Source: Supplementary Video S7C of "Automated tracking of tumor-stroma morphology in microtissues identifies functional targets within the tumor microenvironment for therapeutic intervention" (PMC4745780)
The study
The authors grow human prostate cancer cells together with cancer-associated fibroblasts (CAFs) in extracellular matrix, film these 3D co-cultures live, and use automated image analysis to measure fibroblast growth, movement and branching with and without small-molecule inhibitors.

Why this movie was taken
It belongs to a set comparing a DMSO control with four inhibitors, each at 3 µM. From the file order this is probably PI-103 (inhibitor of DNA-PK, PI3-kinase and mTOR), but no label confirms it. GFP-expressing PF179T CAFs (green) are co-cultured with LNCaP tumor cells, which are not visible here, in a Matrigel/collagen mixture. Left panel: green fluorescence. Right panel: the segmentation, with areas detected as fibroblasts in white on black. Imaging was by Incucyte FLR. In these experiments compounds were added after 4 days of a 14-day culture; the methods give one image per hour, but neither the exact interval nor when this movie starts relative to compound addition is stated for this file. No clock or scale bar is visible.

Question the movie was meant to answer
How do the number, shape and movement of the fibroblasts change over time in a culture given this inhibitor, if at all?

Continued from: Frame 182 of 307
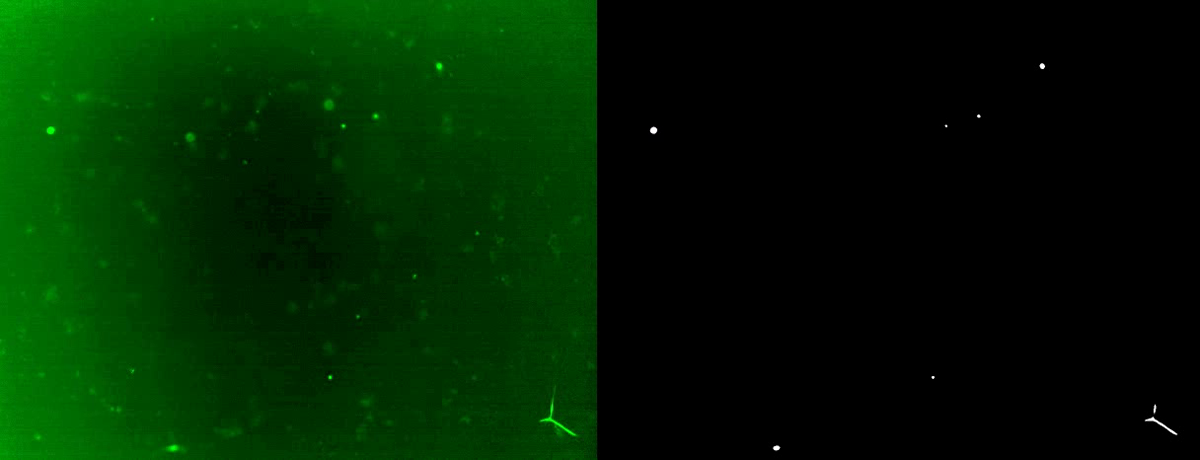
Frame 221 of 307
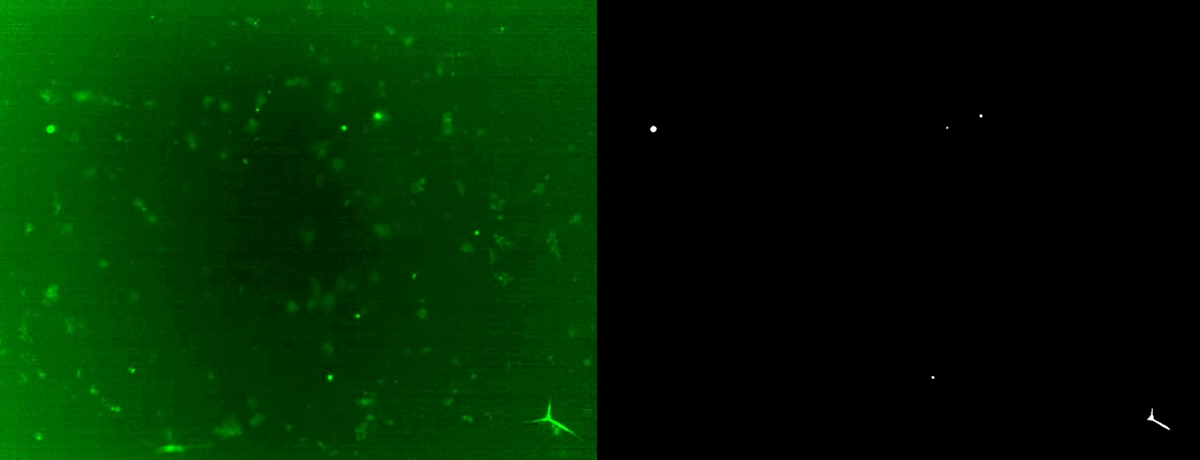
The fibroblasts keep dwindling while the most active survivor holds its ground with restless arms. Three rounded cells disappear at separate times: the pale one near the top centre by frame 195, the bright one at upper right by frame 201, and one left of the centre line by frame 215. The last was bright at frame 208, and its faint neighbours remain visible after it goes, so abrupt lysis with GFP loss is likelier than gradual defocus. Staggered losses suggest continuing attrition, which weakened survival signalling could favour.

At lower right, the forked fibroblast's upward arm varies without a steady trend: longer near frames 193–198 and 213–217, shorter near frame 208 and again by frame 221. Its left arm reaches out farther around frames 212–217. Local protrusion and retraction could do this while the branch point stays anchored, but small focus changes along tilted arms could as well. The bottom cell flattens into a longer, dimmer spindle that the segmentation drops.

The faint, granular bodies brighten relative to the background without migrating or branching. Many lie where fibroblasts used to be, so remnants are a good fit for those; others were dark in fresh medium and may be LNCaP cells or debris.

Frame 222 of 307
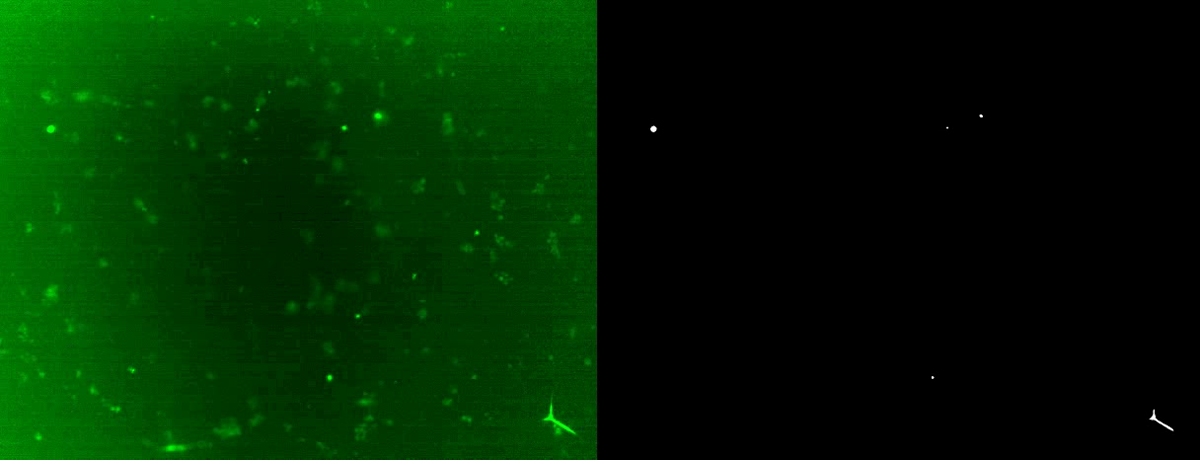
Over this single step the fibroblasts are essentially stable: every distinct survivor persists, and no new cell spreads or is lost. The bright rounded cell at upper left stays compact and in place, and the faint granular bodies around it keep their shapes and positions. This supports reading them as non-motile material rather than active fibroblasts. The nearby change is mostly in the medium's uneven glow.

The forked fibroblast at lower right looks slightly different: its upward arm keeps its length, its left arm looks shorter, and its branch point is displaced by a very small amount. A single step of this size cannot separate contraction from a small focus change along a tilted cell, so it is not evidence of migration. The survivor keeps all three arms, so its adhesion and cytoskeletal tension are probably intact.

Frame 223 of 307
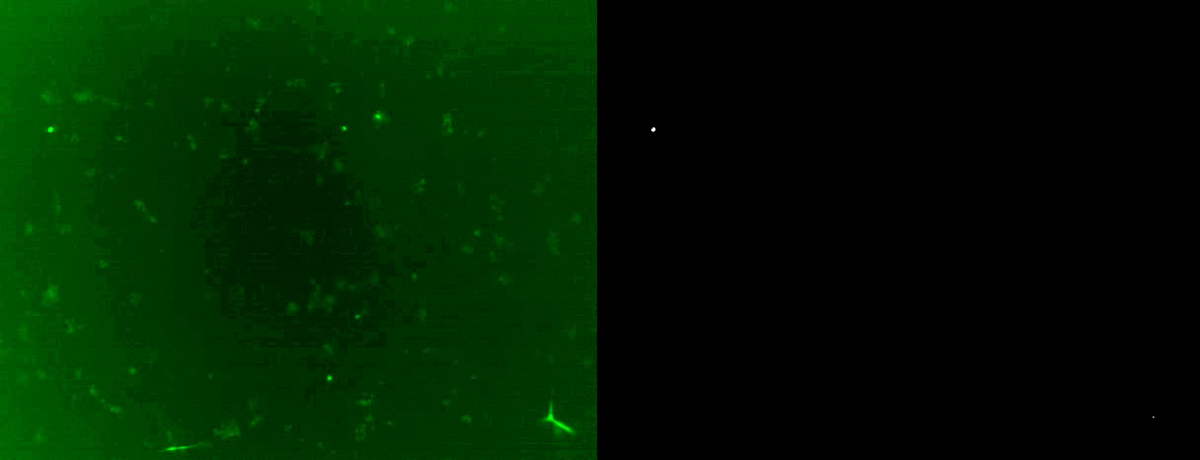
The fibroblasts are essentially unchanged over this step, and the drop from about half a dozen segmented objects to two is not a wave of death. The forked fibroblast at lower right is almost erased from the segmentation, yet it still shows a bright branch point, a long lower arm and an upward arm. The background and most bodies dim together while the bottom spindle becomes crisp and the forked fibroblast softens, so a focus change, probably with display rescaling, explains the detector's failure.

The bright upper-left fibroblast looks smaller and slightly oval, which the same sharper focus there would produce; condensation cannot be judged from one step. The compact bodies near the upper and lower centre also keep their signal, but they were dark in fresh medium and are probably not fibroblasts, so they do not count as survivors. The same holds for a small body right of centre that fades here.

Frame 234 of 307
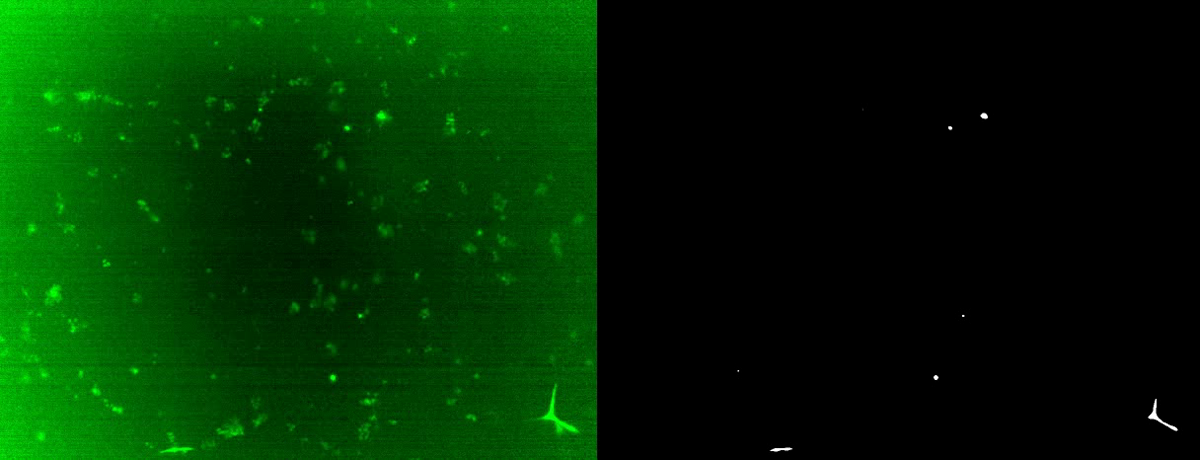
The fibroblasts lose one of their brightest survivors while the rest hold steady. The compact cell at upper left is still bright and in place at frame 233, and by frame 234 only a faint granular trace is left, although nearby bodies are still visible. Loss within a single frame fits membrane rupture and GFP escape, although detachment or a depth change is possible. Its size had varied back and forth with focus over the preceding frames, so no gradual condensation led up to it. Reduced survival signalling could contribute, but one death cannot show that.

The whole field brightens at this same moment, probably because the display rescales once its brightest cell is gone, so the newly segmented objects are not recruits or proliferation.

The forked fibroblast at lower right keeps all its arms, with no progressive retraction, and the bottom spindle stays elongated. Adhesion and cytoskeletal tension therefore probably persist in these two. The small body right of centre is visible again by frame 225. The granular bodies still neither migrate nor branch.

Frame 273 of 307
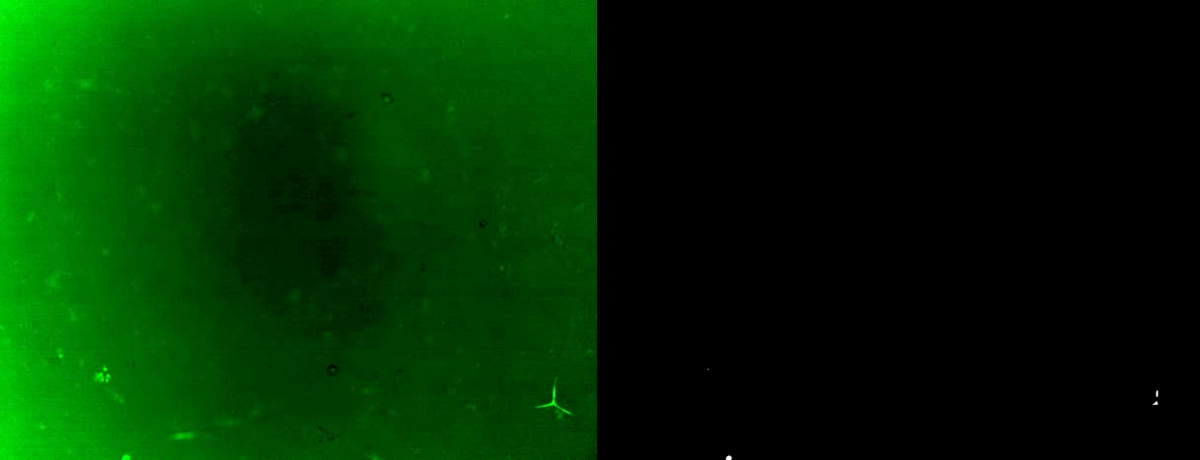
The fibroblasts are down to one clear, GFP-rich group, the forked form at lower right, and the culture has probably been fed or re-dosed a third time. Little changes through about frame 264. Focus is lost at frame 265, the field returns shifted upward and uneven at frame 266, and the background jumps by frame 267, near day 11 if frames are hourly from seeding. The plate was probably moved and the gel settled differently; the presumed DMSO culture brightens at the same time.

The brighter medium helps separate cell types. The forked fibroblast still outshines it and keeps three thin arms, so its membrane, cytoskeleton and adhesions are probably intact. The compact bodies at upper and lower centre turn dark in place for the third time and are no larger than before, as non-growing LNCaP cells or debris might be. The granular bodies are masked and partly re-emerge as the glow fades, arguing against sudden mass death.

The bottom spindle remains as a faint streak. The bright body at the bottom edge probably entered with the shift rather than migrating. A granular bright cluster at lower left was absent at frame 266 and appears with the medium, so it is probably settled cells or debris. Sparse survival contrasts with the network in the presumed DMSO culture.

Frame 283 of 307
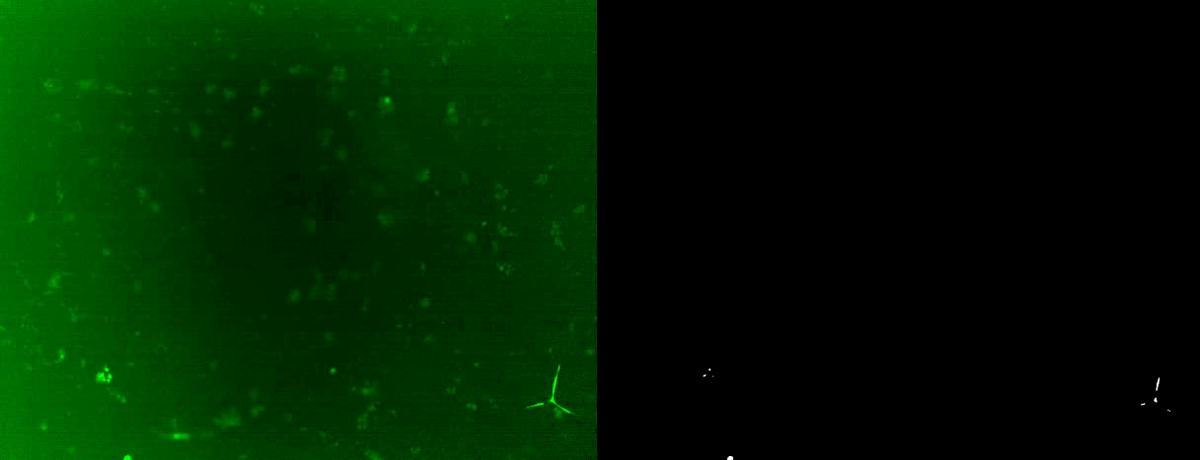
The surviving forked fibroblast is still remodelling: its upward arm lengthens over the interval, most clearly after about frame 281, and by frame 283 its visible length has nearly doubled, while the branch point barely moves. Net growth over several views makes real extension likely, though a slow focus drift along a tilted arm after the plate moved could add to it. Actin assembly at the tip, with adhesion to collagen and cytoplasm flowing into the arm, probably drives it. The left arm nearly vanishes at frame 278 and then returns, so that is more likely focus than retraction. With its branch point in place, the cell seems to be probing its matrix rather than migrating. Any inhibitor present has not abolished protrusion in this cell.

Elsewhere, no further fibroblast loss is evident. As the medium's glow fades, the compact bodies at upper and lower centre turn from dark to bright in place, and the granular bodies re-emerge without moving or branching. They may be LNCaP cells, debris or fibroblast remnants; their return is not regrowth.

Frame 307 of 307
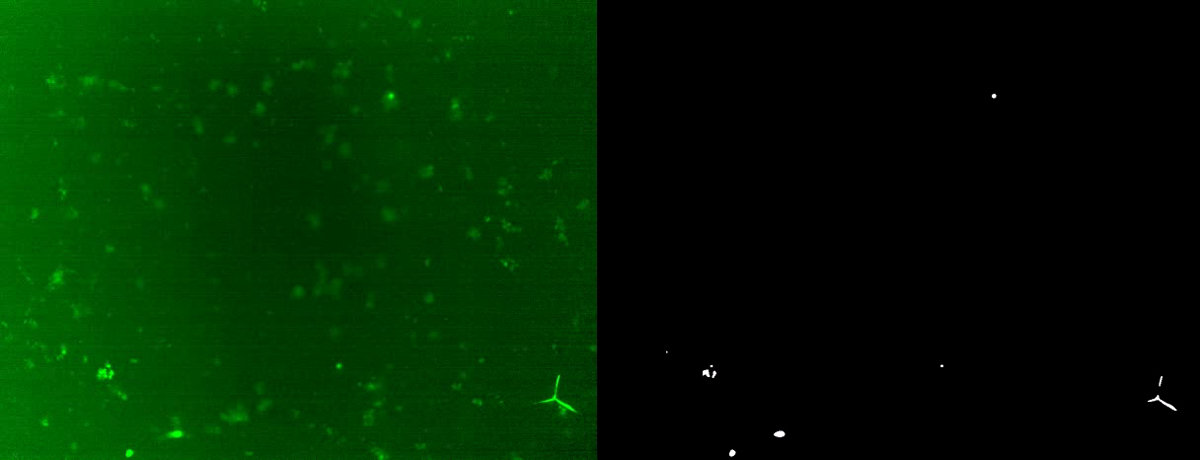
The forked fibroblast ends the film alive and still branched. Its upward arm is longest around frames 287–291 and looks much shorter by frame 296, but a bright outer segment then appears detached from the branch point, lies about as far out as before at frame 303, and is joined again by frames 305–307. The arm therefore probably did not retract and regrow: a long, tilted arm with its neck passing out of focus would look like this, although a bulge of cytoplasm moving along a thin process is also possible. The lower-right arm stays bright throughout.

The bottom spindle condenses into a shorter, brighter oval, perhaps losing adhesion, although focus could contribute. Granular bodies neither migrate nor branch, and the bottom-edge body rises with a slight shift of the whole field. The extra segmented objects were already present, so this is not proliferation.

The film ends with sparse survival and no network, whereas the presumed DMSO culture ends with a wide, branched one. Losses began before the probable dosing, but the failure to recover and expand afterwards is what sets this culture apart.

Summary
Fibroblasts embedded in collagen-rich matrix normally adhere through integrins, extend actin-rich protrusions and pull with actomyosin; PI3-kinase/mTOR signaling supports survival, growth and motility. Here about 66 GFP-positive fibroblasts begin dispersed and rounded (frame 1). A minority spread between about frames 12 and 96, some becoming spindles or branched cells, while GFP-positive cells fall to just over 30 by frame 64. Several dim or vanish in place, probably through death and GFP loss, although focus and movement out of view contribute uncertainty.

Medium fluorescence jumps at frames 4, 97, 169 and 266–267. The presumed DMSO movie jumps at the same frames, so this is shared handling or feeding, not a drug signal. If imaging was hourly from seeding, the last three are about days 4, 7 and 11. Losses continue between jumps, and the bright upper-left cell vanishes within one frame (233–234). A forked form at lower right, two fibroblasts that were separate until about frame 50, keeps its arms to frame 307. No fibroblast network forms.

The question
The movie shows strong loss of visible GFP-positive fibroblasts, limited spreading and little sustained migration (frames 1, 64, 168, 222, 307). The forked survivors keep their processes, and one arm visibly lengthens over frames 273–291, so protrusion is not fully abolished.

Comparison with the presumed DMSO movie (identified by file order) separates two phases. Before frame 97 both cultures thin: segmented objects fall from 72 to 49 there and from 50 to 23 here, with segmented area nearly steady in both. After frame 97 they diverge: in DMSO the area grows about fivefold, from 0.95% to 4.7% of the field, and a branched network forms; here it falls about threefold, from 0.3% to 0.1%. This supports an inhibitory effect on survival and expansion after dosing, but one field per arm, a lower starting density and unconfirmed compound identity and timing prevent proof. Segmented counts also mislead: focus, background and display rescaling hide cells, and late masks include non-fibroblast bodies.

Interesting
First, attrition precedes the probable dosing and also occurs in the presumed control. Sparse fibroblasts may lack adhesion or survival signals: control lung fibroblasts on polymerized collagen without serum rounded up and only about 45% were viable after 48 hours, with Akt activity suppressed [PMC3620276]. Early loss is fairly certain, its cause is not. Vary seeding density and LNCaP presence, with caspase and membrane-integrity dyes and z-stacks.

Second, the forked pair persists while most others vanish. Contact between the two cells, stronger matrix adhesion or PI3-kinase-independent protrusion could protect them; inhibitor resistance is speculative. Its arms often change with focus, so z-stacks are needed. Image phospho-AKT and phospho-S6, or a live AKT reporter, with a membrane label, then perturb ROCK or integrins.

Third, the faint bodies that spread after frame 105 probably have two origins. Roughly half of the earlier fibroblast sites later carry one, far more than chance, so some are probably fibroblast remnants. Others, including two compact bodies at upper and lower centre, never showed GFP before frame 97, turn dark at frames 97, 169 and 267 and glow again in between. They do not grow over those 170 frames, while dark bodies in the presumed control and FAK-inhibitor cultures enlarge, as LNCaP organoids would. If they are LNCaP cells, their growth may be arrested too; confidence is low. Use RFP-labeled LNCaP, spectral imaging, and LNCaP-only and cell-free wells with and without compound.

